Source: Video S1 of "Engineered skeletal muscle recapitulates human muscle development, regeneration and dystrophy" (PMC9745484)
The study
The authors direct human pluripotent stem cells towards skeletal muscle without transgenes or serum, using a timed series of growth factors and small molecules. They do this in flat (2D) monolayers and in 3D collagen/Matrigel tissues, and examine the structure and function of the cultures.

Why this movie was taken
It is part of the basic description of the 2D cultures. It shows a skeletal myocyte culture at day 30 of differentiation. The protocol uses Matrigel-coated plates; cells may be replated at day 22 and then kept in maturation medium, but whether this dish was replated is not stated. The view is a single panel of transmitted light, with no fluorescent marker described; the purple-grey tint is not explained as a stain. No drug or electrical stimulus is mentioned for this movie. The exact stem cell line, magnification, scale and frame interval are not given, and no clock or scale bar is printed. The paper does not identify individual structures in this field.

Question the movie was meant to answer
Do the cells in this culture show any movement during the recording, and if so, where and with what pattern over time?

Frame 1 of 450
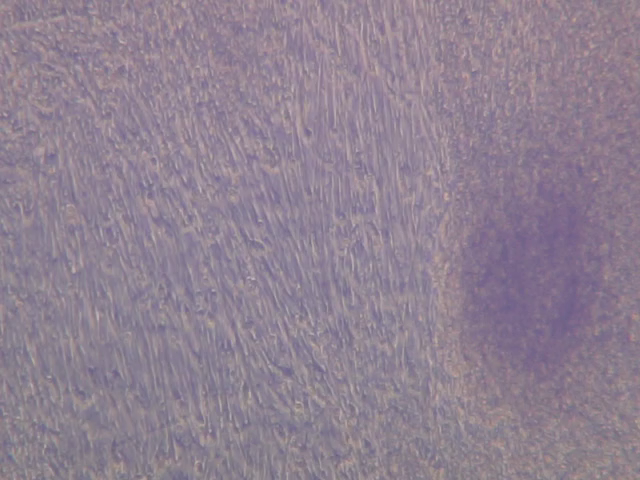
By day 30, this culture has built a dense sheet of long, narrow cells packed side by side along a shared axis, as expected when myoblasts align and fuse into multinucleated myotubes. Fusion, nuclei and striations cannot be resolved here, so some of these spindle shapes may be unfused myocytes or fibroblast-like cells. The sheet fans gently, and its order breaks down at the upper corner far from the dark mass, where shorter cells lie in mixed directions. The dark mass is probably a thick, multilayered cell aggregate that blocks transmitted light; cells beside it look granular and less aligned, and it may act as an anchor for the sheet.

In skeletal muscle generally, depolarisation of the membrane opens ryanodine receptors through the voltage sensor Cav1.1, calcium leaves the sarcoplasmic reticulum, and troponin lets myosin pull on actin until SERCA pumps the calcium back. Cultured myotubes can twitch without nerve input once this machinery matures. With no stimulus mentioned, the movie asks whether these cells move on their own, and whether any movement is local or shared, rhythmic or sporadic. A single frame shows architecture suited to pulling along one axis, but cannot tell whether any cell is contracting.

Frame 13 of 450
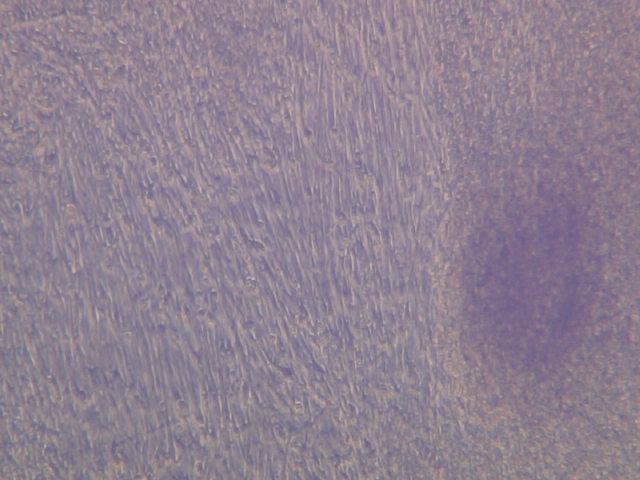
The cells appear to be at rest over this short stretch. The long cells of the aligned sheet keep their positions, lengths and spacing, and the rounded bodies among them stay beside the same neighbours. The dark mass and the granular cells around it show no clear displacement either. The slight differences in sharpness do not amount to shortening, because a contracting myotube should pull itself and its attached neighbours along the fibre axis and then let them return.

This stillness gives a baseline against which any later twitch can be judged. It does not show that the cells cannot contract: in other myotube cultures, spontaneous twitches are often separated by quiet periods, when cytosolic calcium is low and troponin–tropomyosin keeps myosin off actin. Immature excitation–contraction coupling, or force too small to move a densely anchored sheet, would look the same here. Without a known frame interval, the length of the pause cannot be given.

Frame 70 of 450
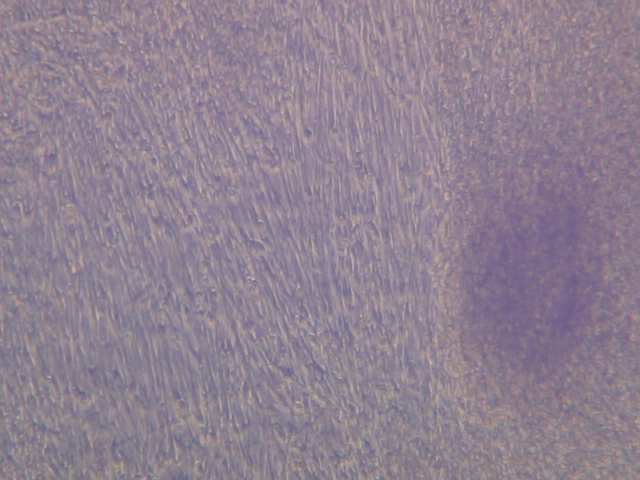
The culture still shows no contraction: the long cells, the rounded cells lodged among them and the border of the dark mass hold the same positions relative to one another. Slight changes in fine texture in the sheet away from the mass share no direction along the fibres and do not carry neighbouring cells with them, so they are no evidence of shortening.

The stillness holds in every frame of the interval, which argues against sustained contracture, progressive retraction, peeling, and also a shared twitch with quick recoil. A twitch confined to one cell and too small to pull its neighbours could still be hidden. The cells probably remain anchored through integrins to the laminin-rich Matrigel and to one another, so that any resting tension is balanced. If contractile myotubes are present, they are between activations, with cytosolic calcium probably low and troponin–tropomyosin keeping myosin off actin. So far, there is no sign of an active site or a rhythm.

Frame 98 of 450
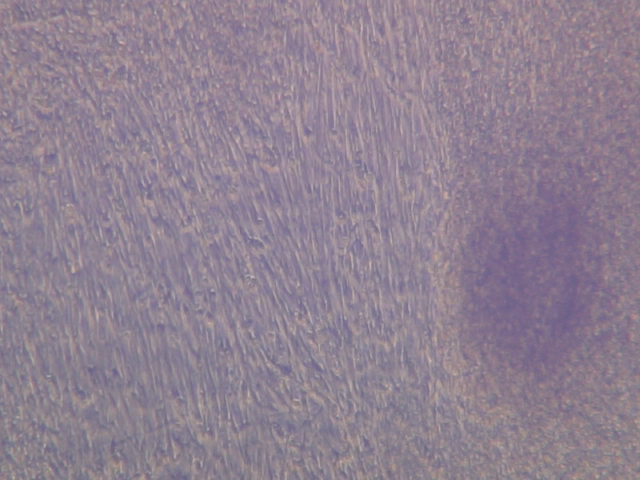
The aligned sheet begins its first visible contraction in the last three frames of this interval, starting at about frame 96. The spindle-shaped and rounded cells in its central and lower parts are drawn together along the fibre axis, away from the lower edge. The movement then reaches the near border of the dark mass, which follows in the same direction a frame or so later. The upper sheet moves less, some cells in the upper corner far from the mass shift slightly the opposite way, and the tissue beyond the mass has not yet moved.

Such unequal, partly opposed movement deforms the sheet, so drift of the dish or a change of focus cannot explain it. An abrupt, shared pull along the fibres fits myosin pulling on actin after a calcium rise, with force passing through cell contacts and matrix; migration would be slower and less coordinated. The displaced rounded cells are probably passive riders, so the moving area need not be the contracting area. Relaxation has yet to be seen.

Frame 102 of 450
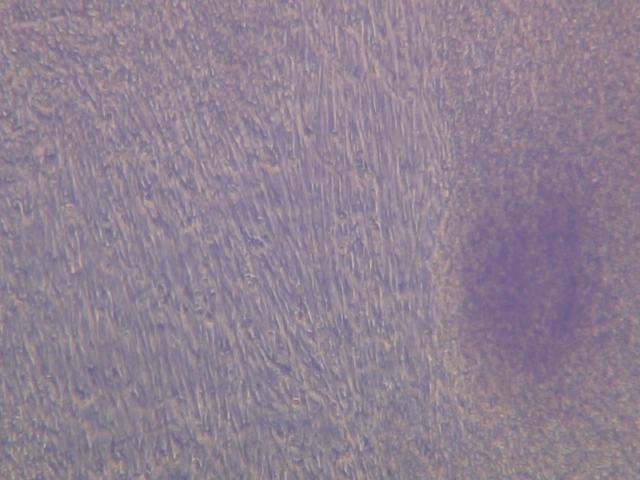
The aligned sheet is still contracting. Over these four frames the cells in its central and lower parts are drawn further along the fibre axis, to about one and a half times the displacement they had at the start of the interval, and their advance slows with each frame. The near border of the dark mass has now moved almost as far as the sheet, and the sheet above the mass, which had barely moved, is pulled upward and round toward it. The tissue on the far side of the mass has started to move the opposite way, toward the lower edge, so the tissue turns around the aggregate's nearly fixed core.

The slowing advance fits cross-bridges building tension against matrix and neighbours that resist more as they are stretched. The later start beyond the aggregate could mean that force takes time to spread through soft tissue, or that excitation reaches those cells later; transmitted light cannot separate these. The aggregate is mechanically coupled to the sheet, and nothing shows that it contracts itself.

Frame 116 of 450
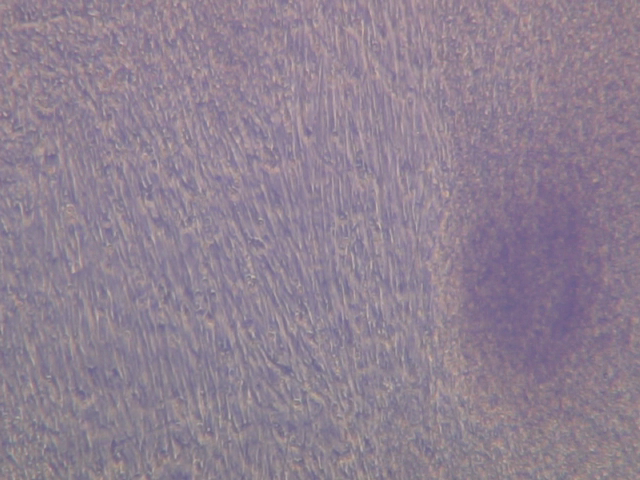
The aligned sheet reaches peak contraction and begins to relax. The cells creep a little further along the fibre axis until about frames 107–108, when the largest shift is about one per cent of the field's height. They then turn back toward the lower edge, and by the end of the interval about a third of the displacement has been released. The near border of the dark mass returns with the sheet, while the tissue beyond the mass, displaced the opposite way, peaks and starts back slightly later.

A return along the same axis completes the sign expected of a contraction: as SERCA lowers cytosolic calcium and cross-bridges detach, stretched matrix, neighbours and elastic proteins such as titin can pull the cells back. A slip of the sheet would not reverse itself. From onset to peak took about 12 frames, roughly 0.4 seconds if this plays at ordinary video speed, which is only a guess. The rounded peak without a long plateau fits a single slow twitch better than a fused tetanus, although calcium was not recorded.

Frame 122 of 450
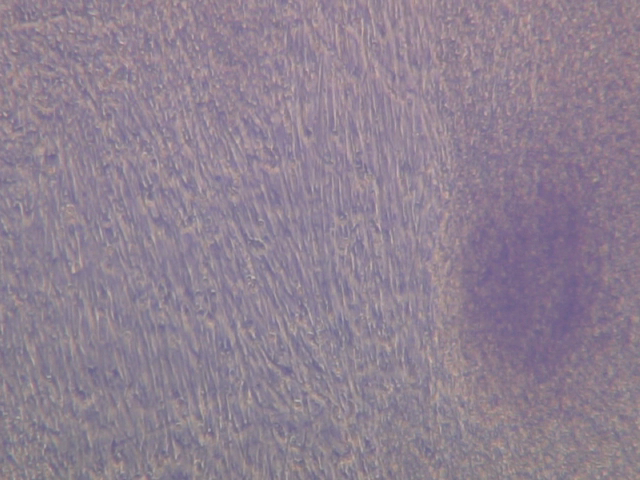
The sheet is relaxing quickly. The spindle-shaped cells and the rounded cells between them glide back toward the lower edge, and by about frame 120, some 12 frames after the peak, half of the displacement is gone. The near border of the dark mass travels back with them, and the tissue beyond it returns in the opposite sense. Every region retraces its own path, so neighbours keep their places relative to one another.

Relaxation is slower than contraction: the pull reached half its size within about three frames of starting. In skeletal muscle generally, release depends on SERCA removing calcium and on cross-bridges letting go, both slower than calcium release; here the soft matrix and passive neighbours may add viscous drag. That the whole tissue returns in step suggests it is being let go by the same pull, not that separate cells are relaxing at their own times. No second pull interrupts the return.

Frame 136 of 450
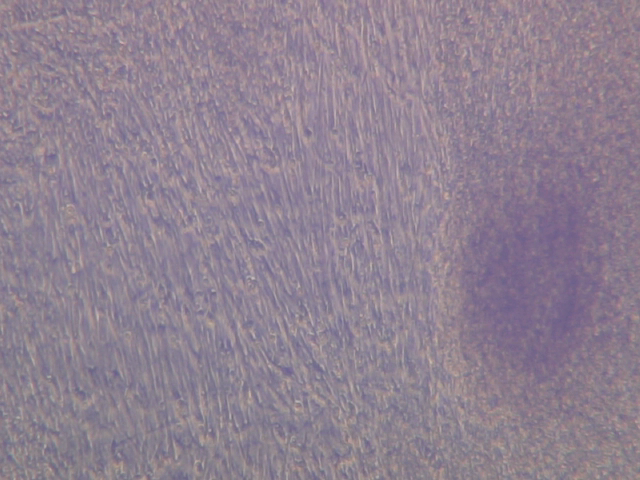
The sheet continues to relax, but ever more slowly. By the end of the interval it has given back more than four fifths of its peak displacement, as the cells in the central and lower parts settle toward the positions they held before the pull and the border of the dark mass settles with them. The tissue beyond the mass also comes back toward its starting place.

The return completes a cycle of pull and release, which favours contraction of muscle cells over a permanent slip. The fast fall has given way to a slow tail. Residual calcium and a few slowly detaching cross-bridges could hold this last part of the tension, but a viscoelastic layer of cells and matrix would also creep back slowly after all active force had gone. These frames cannot tell the two apart. No second pull appears, so one event gives no evidence of rhythm.

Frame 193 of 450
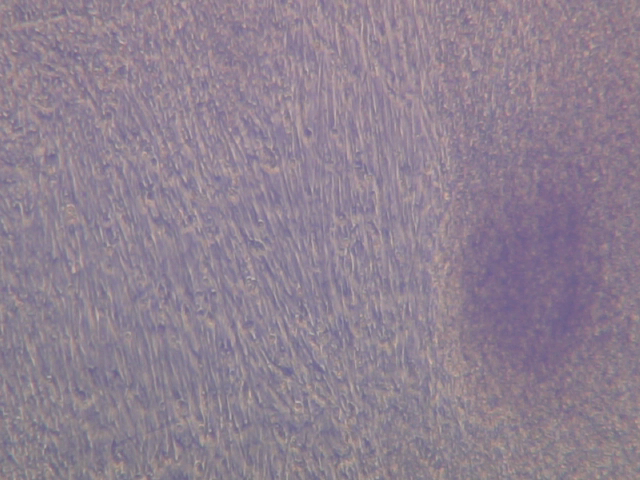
The sheet is settling through the last of its relaxation, with no new contraction. The remaining displacement shrinks from about a sixth to about a tenth of its peak, a creep too slow to notice between neighbouring frames. The pattern of what remains is the same as during the pull, so the tissue is still unwinding from that event and not drifting as a whole. The dark mass and its border settle with it.

Such a long tail, many times longer than the contraction itself, looks more like viscoelastic recovery of matrix and cell layers than active tension, although a little lingering cross-bridge force is possible. The contractile cells are probably at rest, with calcium back in the sarcoplasmic reticulum. What sets the pause is not visible: in other cultures, rat myotubes fire spontaneous action potentials as they contract (PMC5095645), and the cells here may simply not have reached threshold again.

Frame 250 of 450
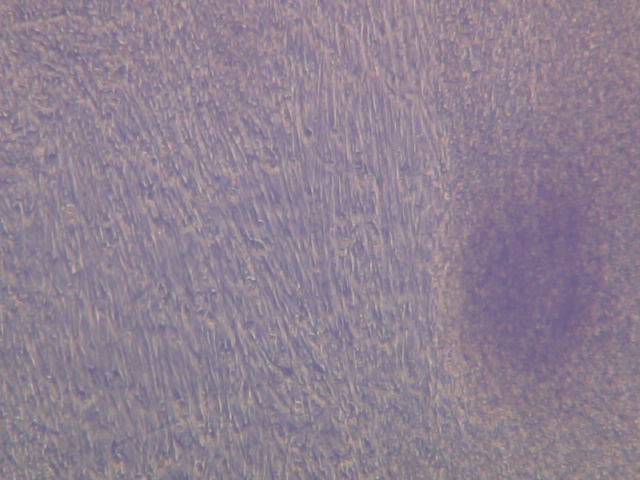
The aligned sheet stays at mechanical rest, with no new pull. The long cells and the rounded cells lodged among them keep their positions and neighbours in every frame, apart from a very slow creep that takes back a little more of the displacement left by the contraction. The dark mass and its granular rim also hold their place.

More than half the recording has passed with one completed contraction and relaxation, so the culture is contracting sporadically at most so far, not beating continuously. The quiet is genuine at the scale of the tissue, since no frame shows a shared movement even a small fraction as large as the earlier pull. The contractile cells are probably below the threshold for calcium release. Twitches confined to single cells, too weak to move their anchored neighbours, could still be hidden.

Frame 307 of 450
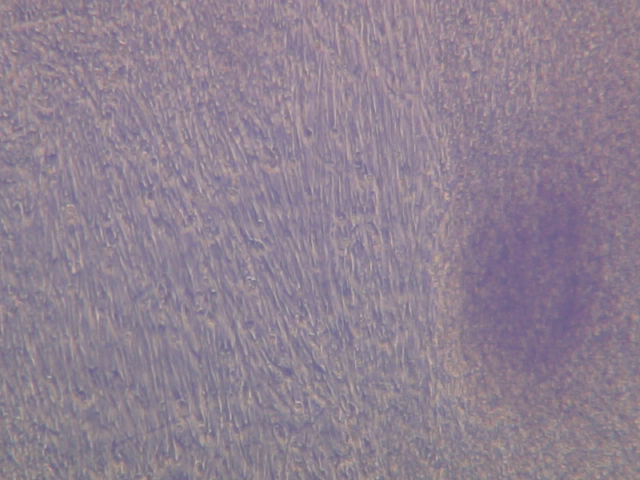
The aligned sheet stays at mechanical rest, with no pull and almost no remaining recoil. The rounded cells and the long cells beside them keep the same positions and spacing throughout, and their edges change only by flicker. The cells now lie close to where they were before the contraction, within a few per cent of its peak displacement, and the dark mass and its granular rim are equally still.

The near-complete return shows that the earlier pull left the sheet attached and intact, since torn contacts or slipped adhesions would have left cells permanently out of place. It also argues against a lasting contracture, in which calcium stays high and cross-bridges hold tension. The long pause probably means that whatever triggers the contractile cells, whether their own depolarisation or input from other excitable cells in the culture, has not fired again. A weak twitch within a single cell would escape notice.

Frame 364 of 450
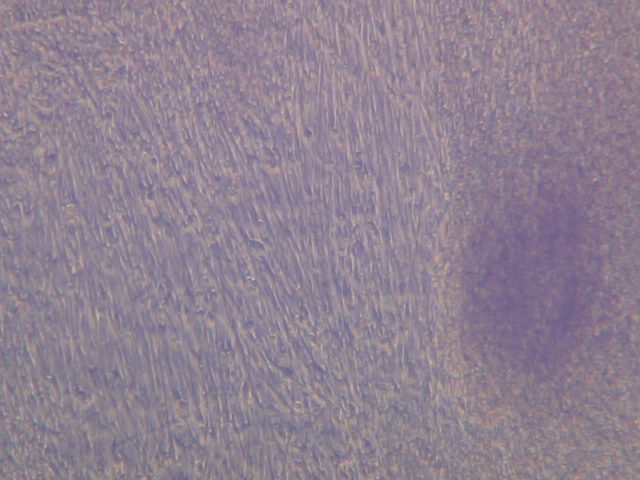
The aligned sheet remains at mechanical rest, with no pull or recoil. The long cells and the rounded cells lodged among them keep the same neighbours and spacing, and the dark mass and its granular rim hold their place.

About four fifths of the recording has now passed with a single contraction and relaxation, so regular beating at a short interval is not what this sheet does. The preserved spacing also argues against slow retraction or detachment, which would open gaps or draw cells toward the aggregate. The cells are held by matrix and neighbours with their tension balanced, and the contractile ones are probably waiting below threshold with calcium stored. Because the sheet has already shown that it can pull and let go, immaturity or over-firm anchorage is a poor explanation for the quiet; lack of a trigger is more likely. A twitch confined to one cell could still be missed.

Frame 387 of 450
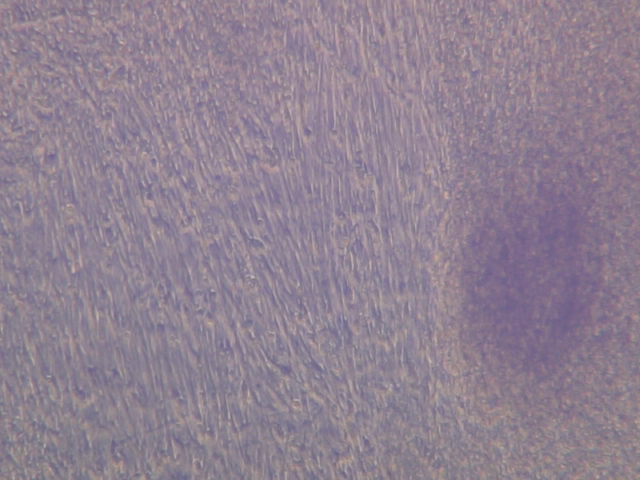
The aligned sheet contracts again at the very end of this interval. The long cells and the rounded cells lodged among them hold still until frame 386, when those in the central and lower sheet are drawn together along the fibre axis, away from the lower edge. By the last frame the near border of the dark mass is beginning to follow, the upper sheet moves less, and the tissue beyond the mass is still in place.

This repeats the start of the first contraction in the same cells, direction and order, about 290 frames later, so the same myotubes probably fired again. In other human stem cell cultures, myotubes show spontaneous calcium transients without stimulation (PMC5760720); a similar release could have triggered this pull, with rounded cells carried passively. The trigger could also be excitation from neurons, if the culture contains any, or from cells outside the field. Two events give one interval, not a rhythm.

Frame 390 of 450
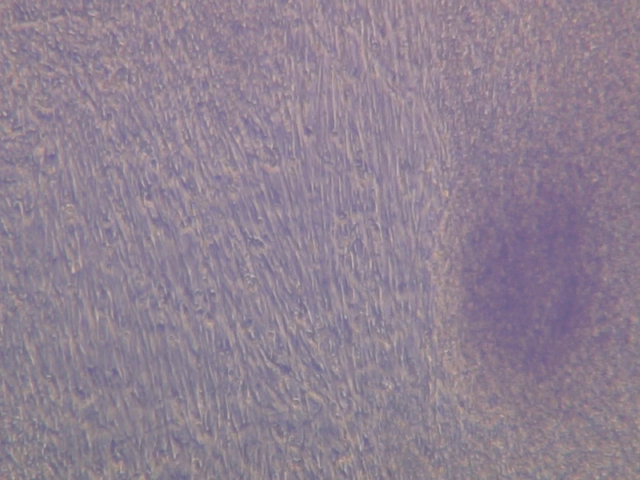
The aligned sheet pulls hard over these three frames. The overall displacement about doubles as the long cells and the rounded cells lodged among them are drawn further along the fibre axis. The near border of the dark mass catches up with them, the sheet above the mass is pulled upward and round it, and the tissue on the far side starts to move the opposite way.

This is the same sequence as in the first contraction, with the sheet first, then the border of the aggregate and last the tissue beyond it. A repeatable order suggests that the pull starts in the sheet, or outside the field on the sheet's side, and spreads past the aggregate within about three or four frames. Either force moving through soft tissue or excitation passing from cell to cell could set that delay. The steep rise fits many cross-bridges engaging together after a shared calcium rise, though calcium itself is not visible.

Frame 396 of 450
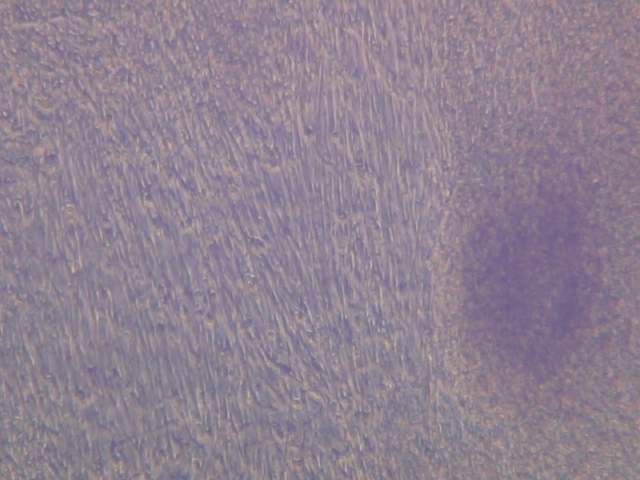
The aligned sheet completes its second contraction and reaches its peak at the end of these six frames. The cells still advance along the fibre axis, but by less each frame, until the pull levels off about ten frames after it began. The near border of the dark mass is displaced almost as far as the central sheet, and the tissue beyond the mass is displaced the opposite way, so the layer is turned around the aggregate's nearly still core.

The size and pattern of this displacement match the first contraction almost exactly. Such repeatability suggests that the same set of myotubes was recruited and pulled against the same passive load, as expected if the set acts all-or-none and the tissue recovered fully in between. The levelling-off marks the balance between cross-bridge force and the resistance of matrix and neighbours. The aggregate is moved by the sheet, and shows no separate pull of its own.

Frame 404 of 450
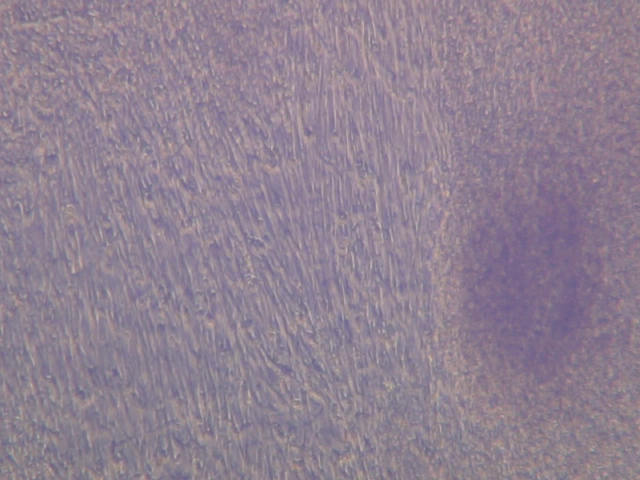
The aligned sheet passes its peak and begins to relax. For the first few frames the cells barely move. The rounded cells in the central part and the dark elongated cell below them then start back toward the lower edge, and about a quarter of the displacement has been released by the end. The near border of the dark mass starts back with them, while the tissue beyond the mass, which peaked a few frames later, has hardly begun its return.

The turn shows active tension falling, as expected when SERCA lowers cytosolic calcium and cross-bridges detach faster than they re-form. The rounded peak without a long plateau again looks like one slow twitch, not a sustained tetanus. The late turn of the far tissue mirrors its late start, so it is probably following the sheet through a compliant connection, or holding cells that were activated a little later.

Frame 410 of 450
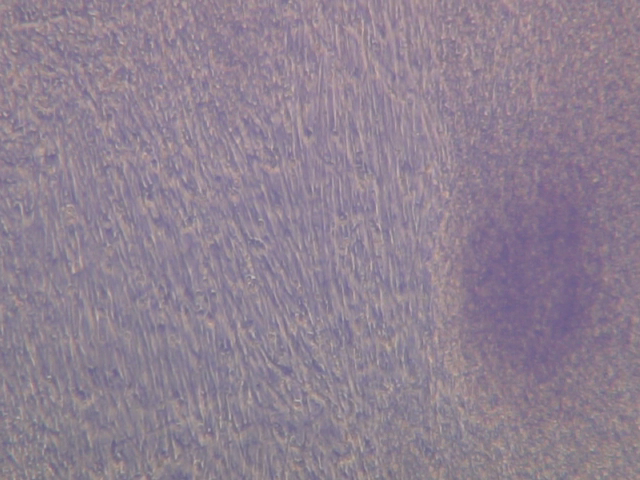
The sheet is in the fastest part of its relaxation. The rounded cells in its central part and the dark elongated cell below them slide back toward the lower edge, and by the end of the interval more than half of the peak displacement is gone. The border of the dark mass returns with the sheet, and the tissue beyond the mass has now clearly started back in its own, opposite direction.

Half-relaxation comes about 13 frames after the peak, close to the time it took in the first contraction. Similar timing in two separate events suggests that it is a property of these cells and their surroundings, set by calcium removal, cross-bridge detachment and the drag of the tissue. Slow calcium uptake by immature myotubes is one possible reason for the gentle fall, but a soft, viscous layer would also lengthen it. No extra pull interrupts the return.

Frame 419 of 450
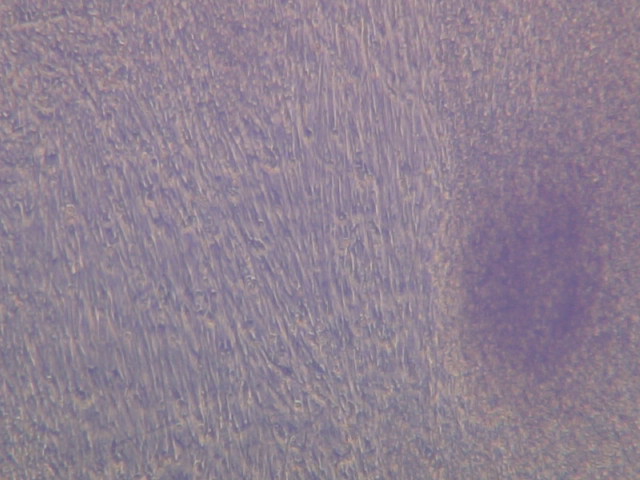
The sheet keeps relaxing, and the return now slows. The rounded cells and the dark elongated cell among the fibres move further toward the lower edge until only about a fifth of the peak displacement is left, and the aggregate's border and the tissue beyond it settle back as well.

The fast fall is again giving way to a slow tail, as it did after the first contraction. By now most cross-bridges have probably let go, and the remaining displacement may reflect slow elastic recovery of matrix and passive neighbours more than active tension. The cells keep their neighbours and go back the way they came, so the contraction has not torn them loose. Two complete pulls with nearly complete releases fit sporadic spontaneous contraction of the same group of myotubes; lasting slips of the sheet would not reverse in this way.

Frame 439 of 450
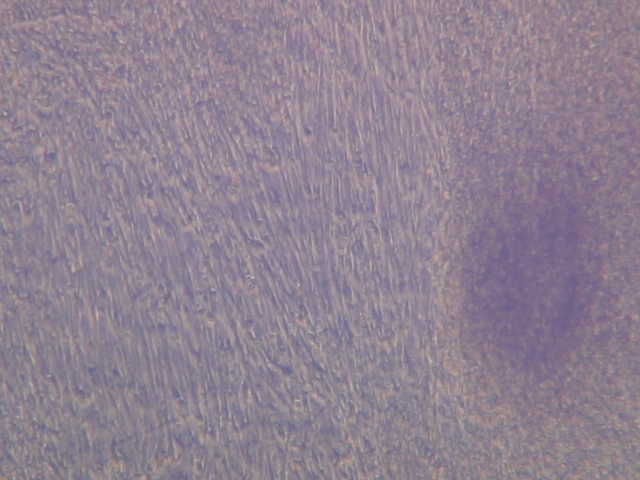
The sheet finishes most of its relaxation, and no new contraction follows. Until about frame 431 the long cells and the rounded cells lodged between them creep back toward rest, leaving roughly a seventh of the peak displacement, as in the slow tail of the first contraction.

From about frame 432 every part of the field, including the core of the dark mass and the upper sheet, starts to move by the same small amount away from the lower edge. The cells keep their distances from one another, so nothing is shortening; the dish or the camera has probably been moved. During both contractions, by contrast, the sheet moved far more than the aggregate's core, and the tissue beyond the mass moved the opposite way. That difference is good evidence that those two events were deformations of the tissue. The contractile cells are probably resting again, with cytosolic calcium low.

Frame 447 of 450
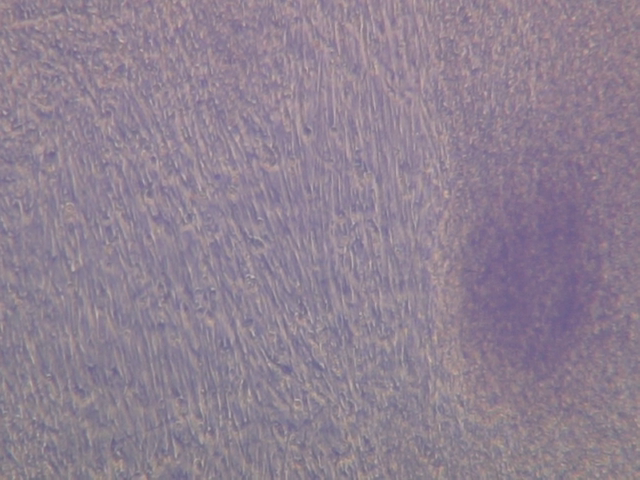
No myotube contracts here, although the whole field jerks. The sheet, the dark mass and the tissue beyond it move together away from the lower edge, partly back, and away again, as one rigid picture. The rounded cells and the dark elongated cell keep their distances from every neighbour, and brief changes in sharpness go with the jerks. Movement of the dish or camera explains this; a contraction would shorten some regions and stretch others.

The layer's own deformation, judged from the positions of cells relative to one another, stays where the slow tail of relaxation had left it. The contractile cells are therefore probably resting with calcium back in the sarcoplasmic reticulum, and cell contacts and matrix carry the jolt without visible slip. The jolt also triggers no pull in these frames, though they are too few to say whether these myotubes respond to being disturbed.

